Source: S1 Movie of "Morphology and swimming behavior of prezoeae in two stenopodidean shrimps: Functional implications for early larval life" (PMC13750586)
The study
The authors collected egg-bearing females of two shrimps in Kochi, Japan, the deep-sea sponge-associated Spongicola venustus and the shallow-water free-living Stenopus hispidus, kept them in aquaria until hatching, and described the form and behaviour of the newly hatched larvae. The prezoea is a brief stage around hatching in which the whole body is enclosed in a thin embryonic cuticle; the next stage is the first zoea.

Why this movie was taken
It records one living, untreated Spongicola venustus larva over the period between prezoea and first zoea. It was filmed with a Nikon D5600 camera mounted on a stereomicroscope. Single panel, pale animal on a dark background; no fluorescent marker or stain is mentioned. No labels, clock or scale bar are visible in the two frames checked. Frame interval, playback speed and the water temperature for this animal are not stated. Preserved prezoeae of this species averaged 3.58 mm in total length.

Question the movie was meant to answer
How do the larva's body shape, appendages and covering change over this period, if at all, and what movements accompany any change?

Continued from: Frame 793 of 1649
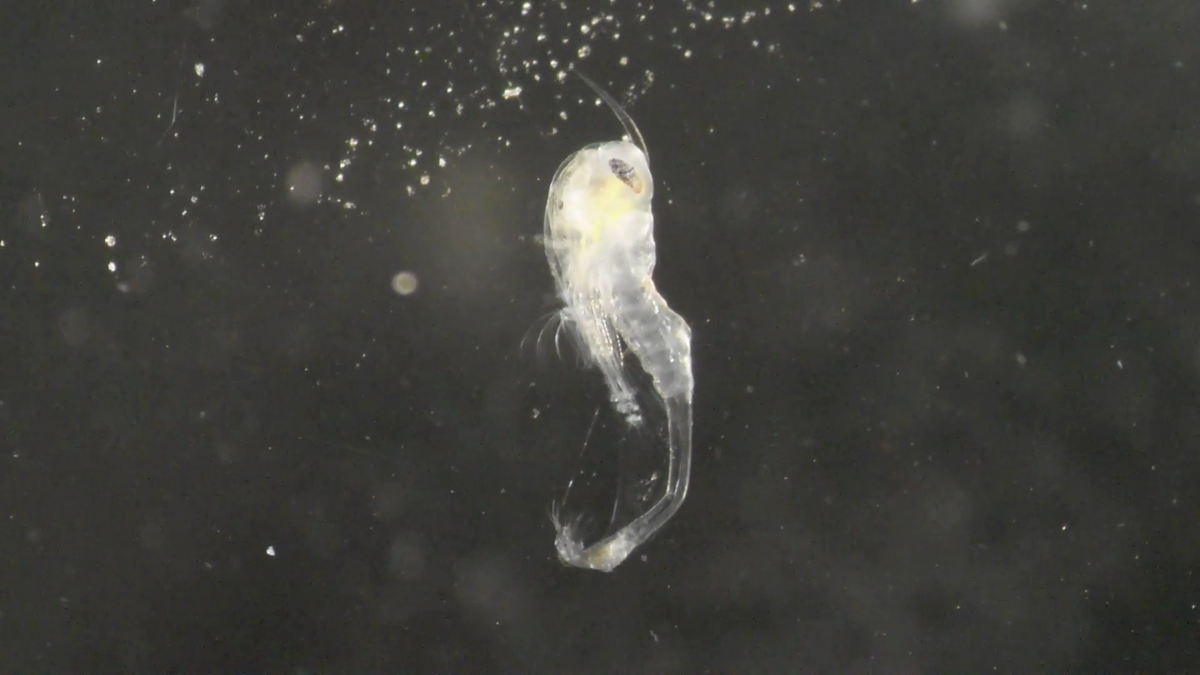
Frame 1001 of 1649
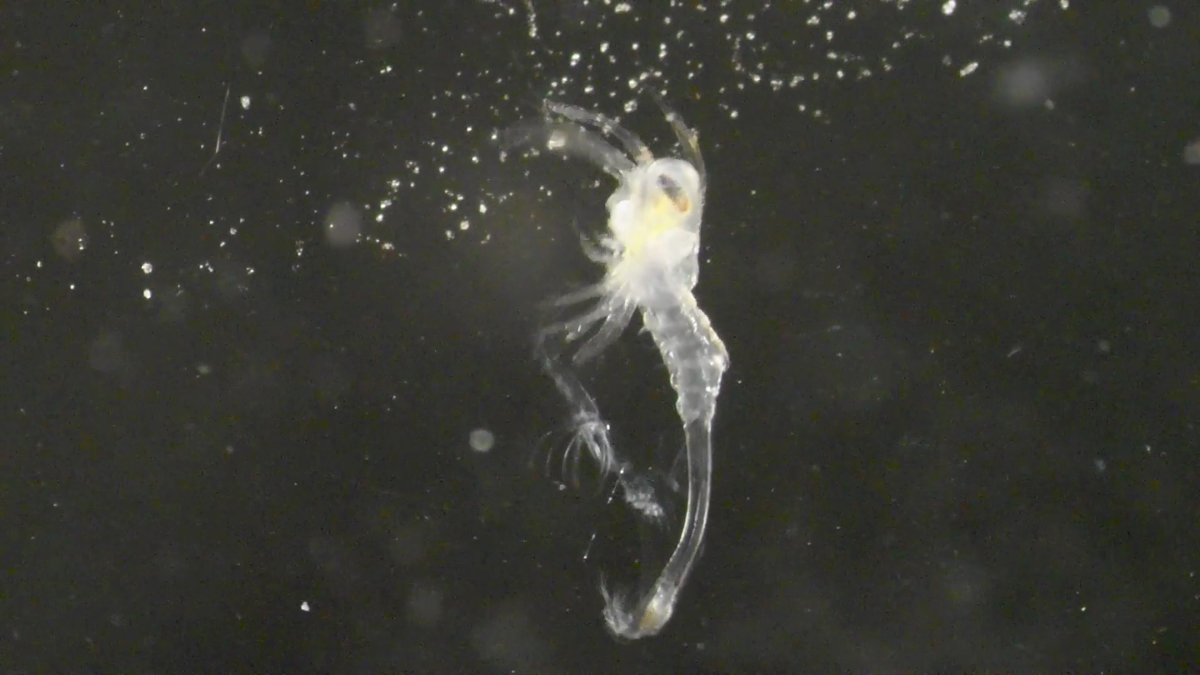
The larva breaks out of its embryonic covering in front, the main step of the molt so far. After a nearly still phase, long head appendages, probably antennules and antennae, suddenly bow away from the head and thorax as loops with their far ends still held. This fits parts being pulled from tight sheaths, driven by muscle and body-fluid pressure. Their departure removes the smooth, rounded outline in front, which their folded shafts had formed, and exposes small appendages, probably mouthparts. One group of shafts swings forward beside the rostrum first. The thoracic limbs then splay out from their bundle, and the remaining bowed shafts spring free a little later and sweep back and forth.

Meanwhile the main abdominal bend opens, perhaps because the extensors now meet less restraint, or as a pull that draws the limbs out.

A crumpled strand, almost certainly shed cuticle, trails from the limb tips toward the tail. It carries the long curved setae and end tuft, so these belong to the old covering. The bowed shafts ran into the strand just ahead of the setae, so the setae may come from the antennal sheaths. The folded tail tip now lies clear of the pigmented telson, joined by a translucent neck, which supports its being an emptying sheath. The strand is still attached, so release is incomplete.

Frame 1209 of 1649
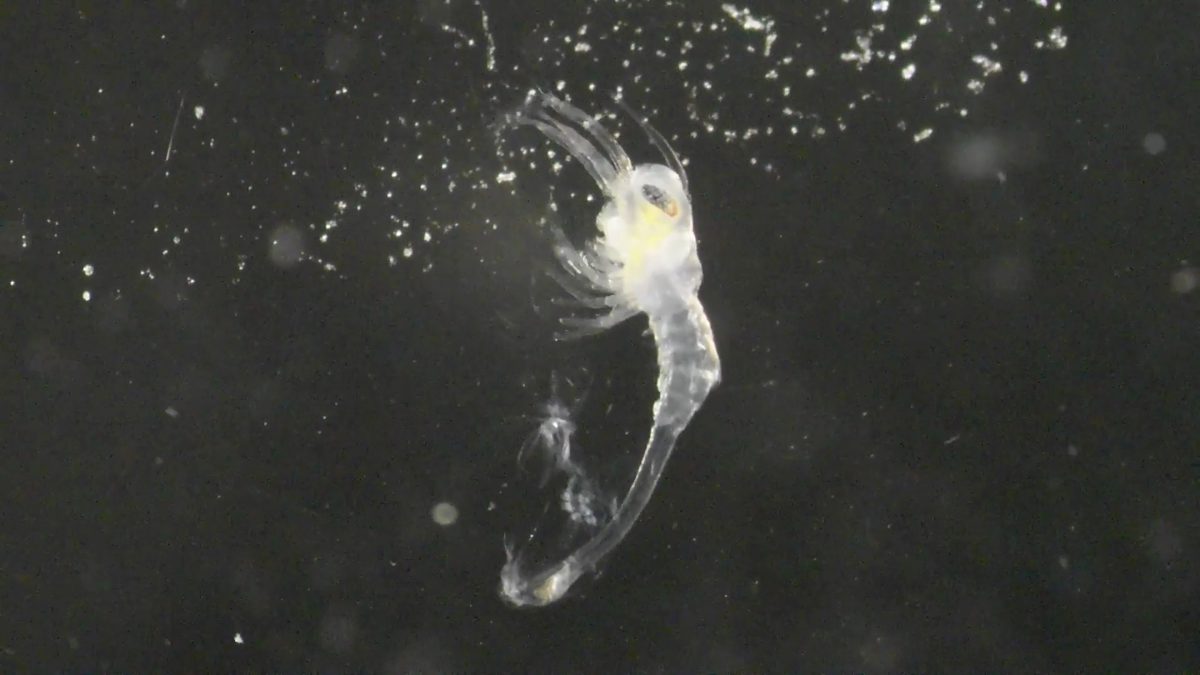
The larva pulls its thoracic limbs free of the old cuticle, leaving the tail as the main place still held. Early in the interval the strand parts from the limb tips. From then on it follows the tail, so it is probably still anchored near the telson. The long curved setae and tuft stay on the strand, as expected if they belong to the shed covering.

The limbs then swing from pointing backward to standing out from the thorax and finally curving headward, as a row of separate shafts. Muscles moving newly freed joints probably drive this, with body-fluid pressure stiffening the soft new cuticle. The antennal shafts repeatedly change angle, as if flexed actively, but no broad setal fans are visible.

The abdomen flexes and partly straightens, ending more bent. The pale fringed cap, probably the old telson cuticle, stays folded beyond the pigmented telson. The abdominal pulls probably work at this last attachment. The animal shifts slightly past nearby particles, but without a clear paddling rhythm this is not established swimming.

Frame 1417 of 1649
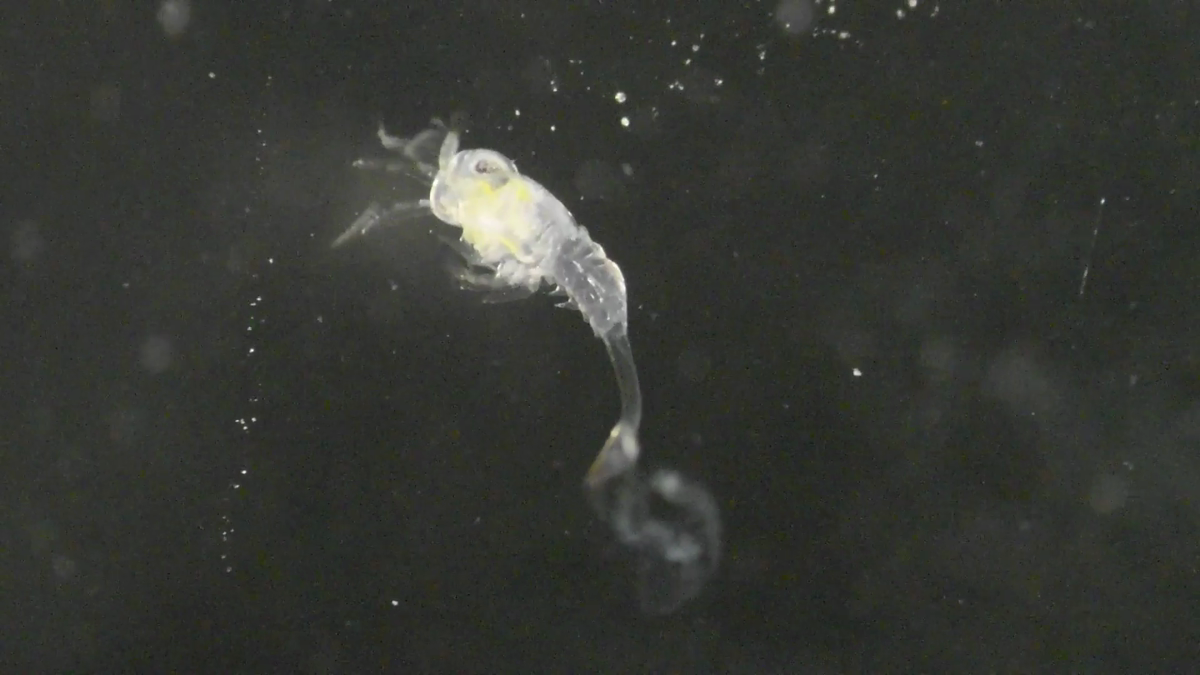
The larva makes two sudden tail flips with the old skin still attached, and by the end has drawn most of its telson out. In the first, the abdomen doubles toward the underside, the blurred body jerks toward its back, and within a few frames the tail is extended again. The larva has also turned, with the limbs on the other side in view. The telson then appears as a broad, pigmented triangle with the pale, crumpled cap across its end.

The second flip is stronger. The body travels most of its own length in about nine frames, past particles that shift much less, and almost leaves view with the skin trailing. In other crustaceans, rapid abdominal flexion of this kind drives backward escape [PMC10068603]. Here it probably also works as a tug: afterwards the skin lies behind the telson as a loose, pale loop, no longer inside the bend, and still touches its end. The particle streaks that follow accompany dish or camera movement that re-centres the larva.

The abdomen is then nearly straight and later bends gently again, perhaps pulling at the skin. The antennae go from forward-pointing to bent and widely spread, and the thoracic limbs lie closer beneath the body, but no beat rhythm can be established.

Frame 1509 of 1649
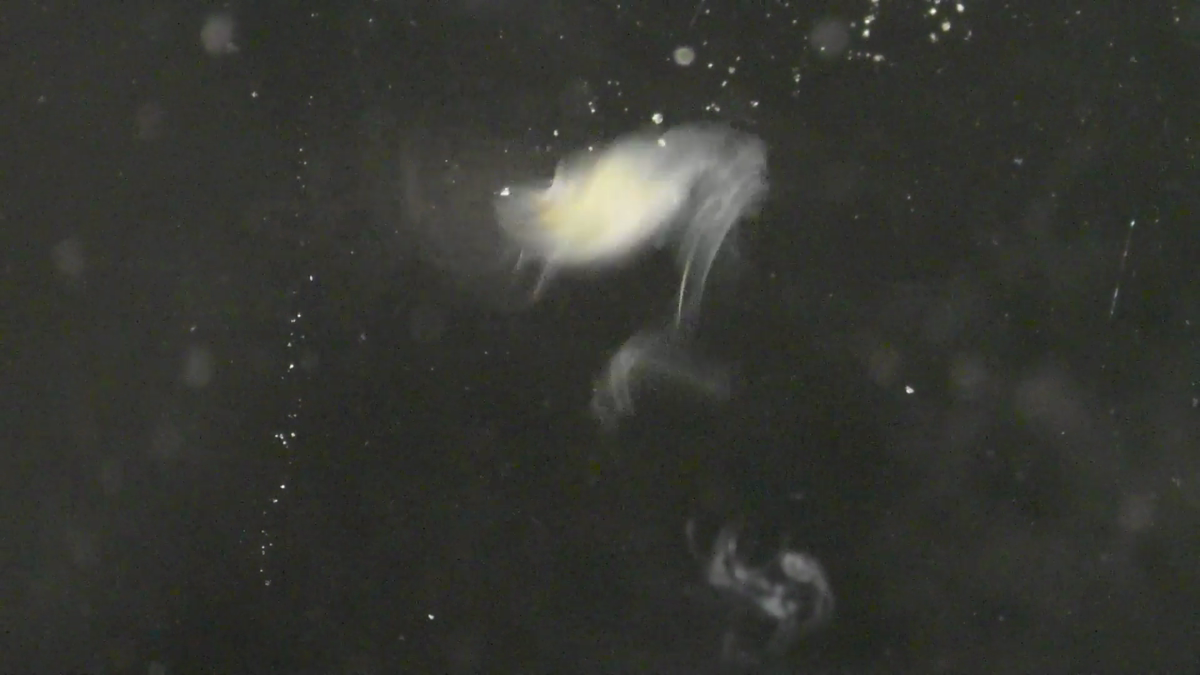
The larva finishes the molt: it leaves its old cuticle behind with another sudden tail flexion, and is now probably a free first zoea. It first bends the abdomen slightly, then extends it until the long, narrow hind part is nearly straight and the telson opens into a broad fan. As it straightens, a gap opens between the telson and the skin, bridged by long setae whose tips still reach the skin. The telson setae are probably being drawn out of their old sheaths, the last parts still held. Meanwhile the thoracic limbs swing out from the body and fold back, and the antennae change from bent and spread to pointing forward, so the freed joints are probably under muscular control.

The abdomen then doubles sharply toward the underside and the body shifts tailward and toward its back. Unlike in the two earlier flips, the crumpled skin does not follow but stays near its former place, clearly separated from the telson. The larva blurs but surrounding particles stay sharp, so the animal itself is moving fast, probably driven by strong abdominal flexors. The flip may have torn the last attachment, though the setae could already have slipped free and only been touching. These single strokes do not establish sustained swimming.

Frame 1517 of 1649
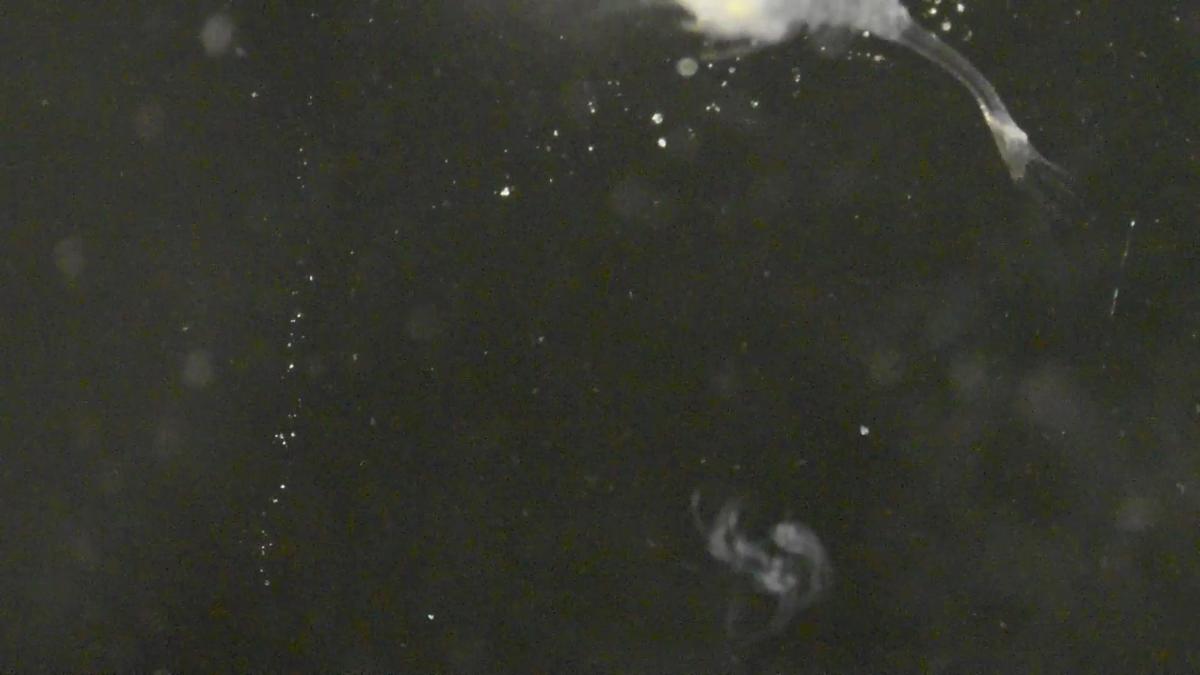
The larva completes its tail flip and resets the tail, now moving as a free animal. From the doubled posture its body shoots tailward and toward its back, past particles that hardly move, so this is real travel. The flexed abdomen and telson fan probably push water headward and under the body, driven by the abdominal flexors. Long front appendages hang below the body mid-move, opposite to its travel, either dragged by water or stroked actively.

The telson then sweeps back as a broad blur, and within a few frames the abdomen is extended behind the body with only a gentle curve. Its setae are fanned and the tail is sharp again, so the extensors have probably ended a quick recovery stroke and the animal has slowed.

The crumpled skin keeps its place and shape and does not follow the tail, confirming complete separation. This flex-and-extend cycle shows effective propulsion without the drag of the skin, but with the head and most limbs out of view, limb paddling cannot be judged.

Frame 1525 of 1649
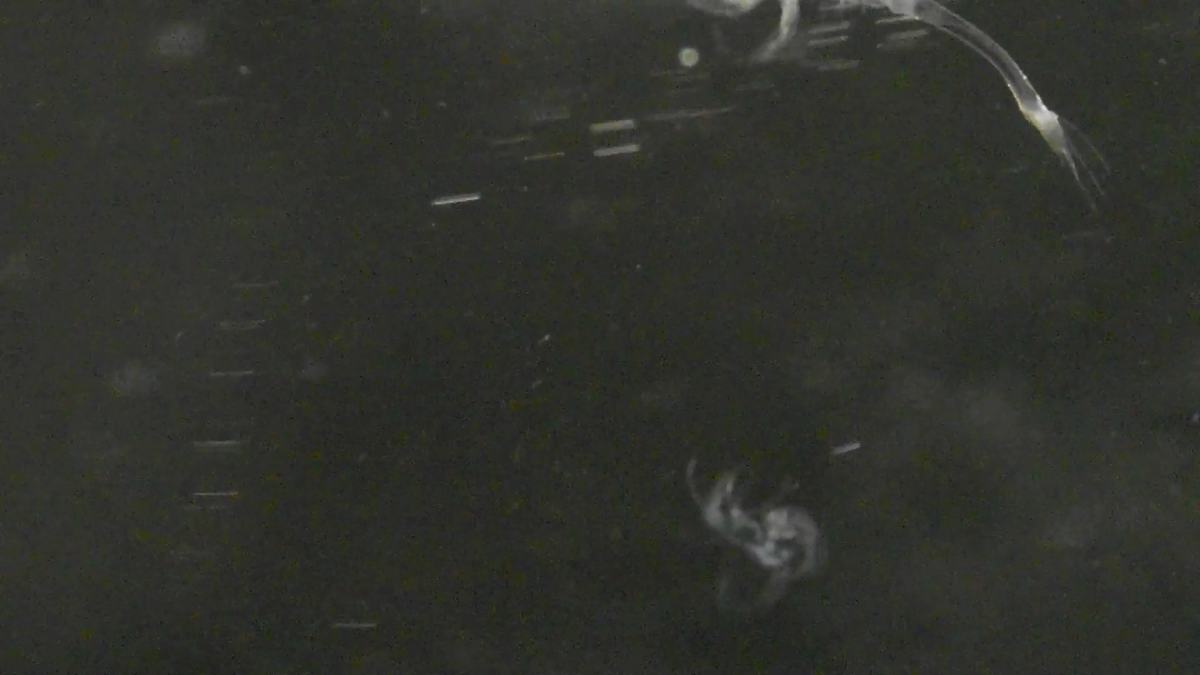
The larva glides out of its tail flip and settles, with the abdomen held in a gentle curve. It creeps slightly tailward and toward its back, far more slowly than during the flip, so momentum is probably dying away. The telson's setae, first swept to one side, soon swing round to trail behind the tail as separate rays, as flexible bristles would when the recovery stroke ends.

A long, curved limb comes into view beneath the thorax and ends more nearly perpendicular to the body. It may be an active limb stroke, but with the body mostly out of view, a passive swing or exposure as the larva shifts is equally possible.

The shed skin floats slightly toward the larva and turns a little, probably in stirred water. At the end, many particles streak while larva and skin both stay sharp and nearly in place, so the dish was probably moved under suspended objects.

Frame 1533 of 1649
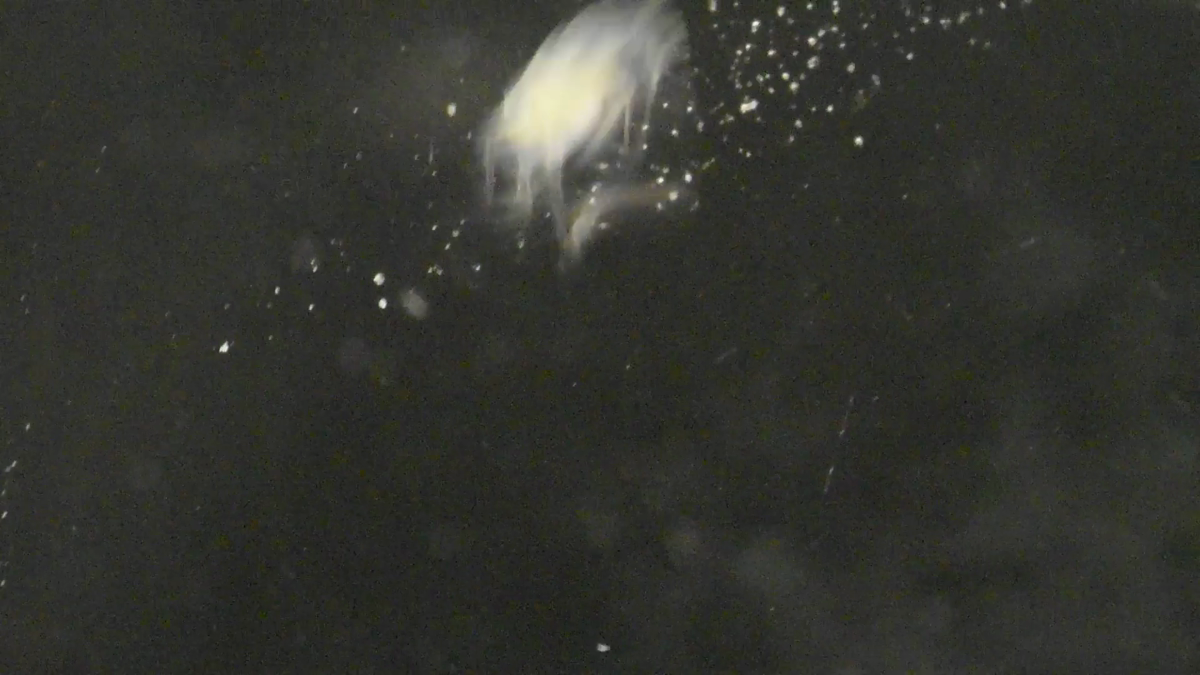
The free larva makes another tail flip soon after the last, so its flexors recover quickly. At first it only drifts with its abdomen extended: body and shed skin cross the field together, in much the same direction as the particles, so this is bulk displacement rather than swimming. The head and thorax then shift rapidly tailward and blur, while the particles have almost stopped. The long extended abdomen is no longer behind the body. A bent, blurred band carrying a pigmented patch like that of the telson lies beneath the thorax, so it is most likely the doubled tail.

Several appendages hang as separate streaks from the head end and underside, probably antennae and thoracic limbs, either dragged through the water or stroking. The dish movement just beforehand may have triggered the flip as an escape response, but spontaneous swimming would look the same. The dense, yellowish interior persists in the thorax, probably yolk still fuelling the new stage. Repeated flips show that this propulsion works reliably, not yet a regular rhythm or limb-driven swimming.

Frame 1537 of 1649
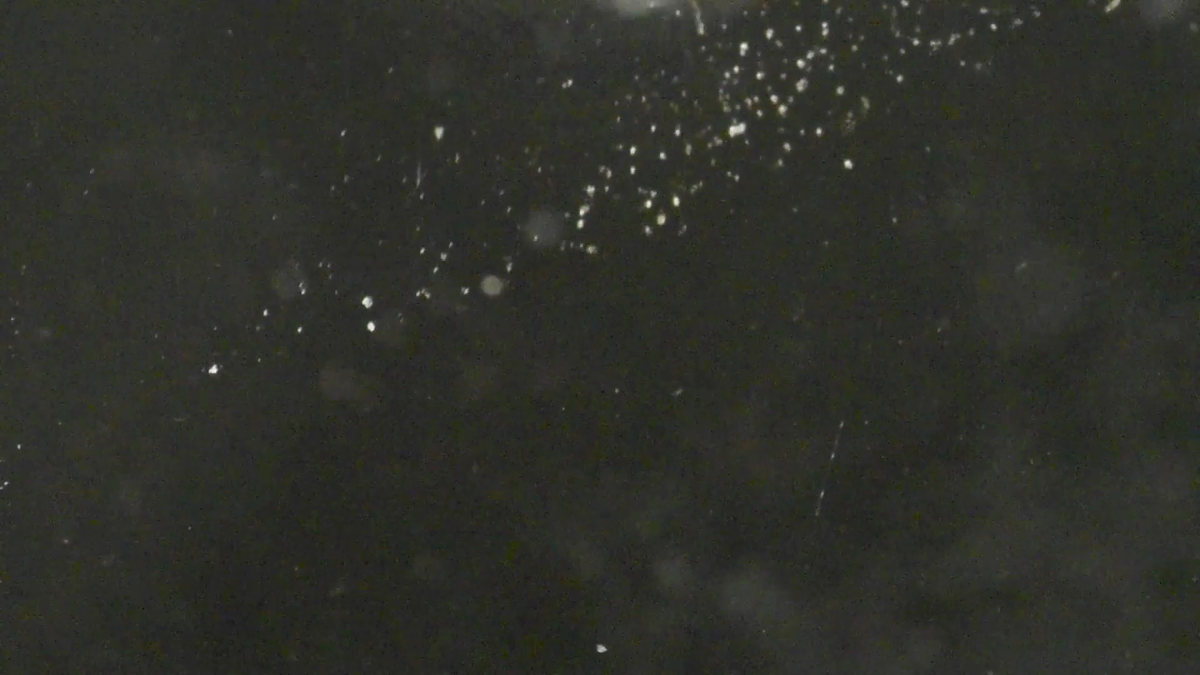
The larva completes the burst begun in the last note and travels almost entirely out of view within about three frames. By then the water its head and thorax occupied is empty, and only a small, pale, out-of-focus patch remains at the edge of the field, probably part of the animal, though the shed skin cannot be excluded. Nearby particles shift only slightly, and roughly opposite to the larva's course, so this is real travel, with the small shared shift probably due to dish or camera movement.

The body leaves on the side away from its hanging limbs, which fits those limbs having been dragged rather than driving the stroke. A strong contraction of the abdominal flexors is therefore still the likeliest motor, though the abdomen itself is now out of sight. Most particles keep their spacing, so they probably lie on the dish floor or outside the wake. Whether the tail resets for another stroke cannot be seen.

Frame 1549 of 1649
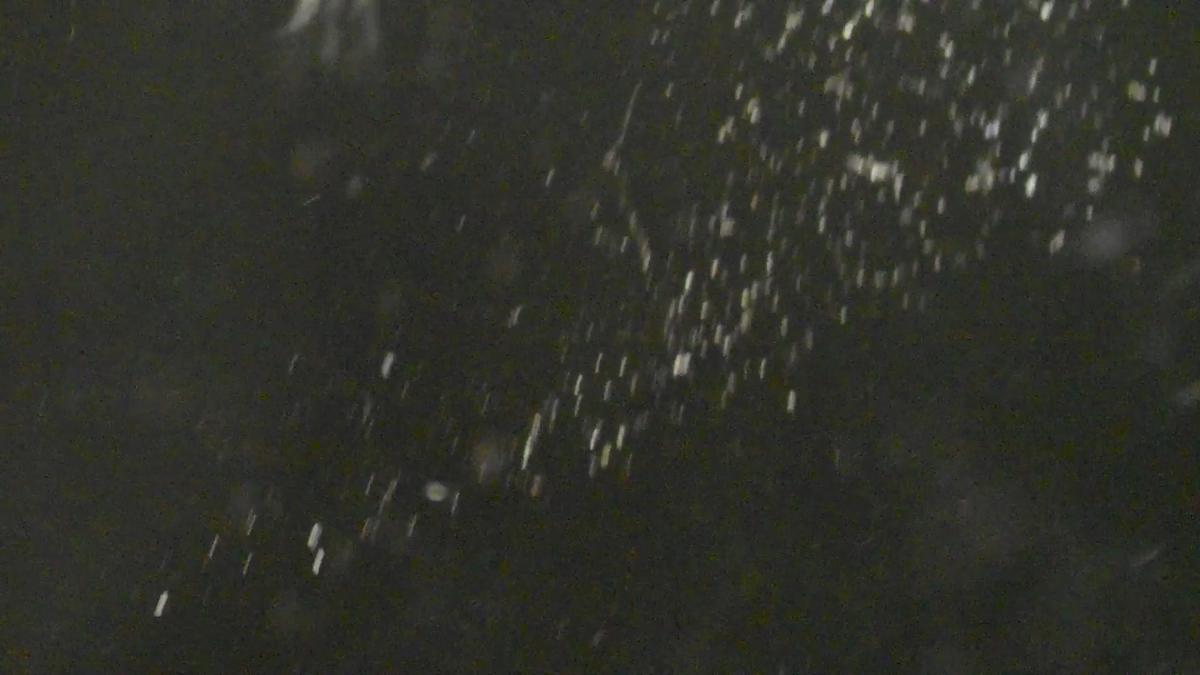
The larva is probably out of view for most of this interval and returns only at the end, as several blurred, parallel shafts hanging in from the side it left by. They are probably the long appendages of its head, antennules and antennae, perhaps with the rostrum, still pointing away from the travel direction, which suggests it kept its orientation after the burst. Without the body in view, thoracic limbs or the shed skin cannot be fully excluded.

The particles shift and streak together with unchanged spacing, so the dish was probably moved to bring the animal back. The shafts' entry is therefore not evidence of swimming back, and their blur is not evidence of a stroke. That such a large shift recovers only the appendage tips suggests the tail-flip carried the larva well beyond the field, although it may have kept moving unseen.

One pale, out-of-focus grain appears to swing away from the settled particles and back, so it is probably suspended in water stirred by the flip or the dish movement. Whether the abdomen reset cannot be seen.

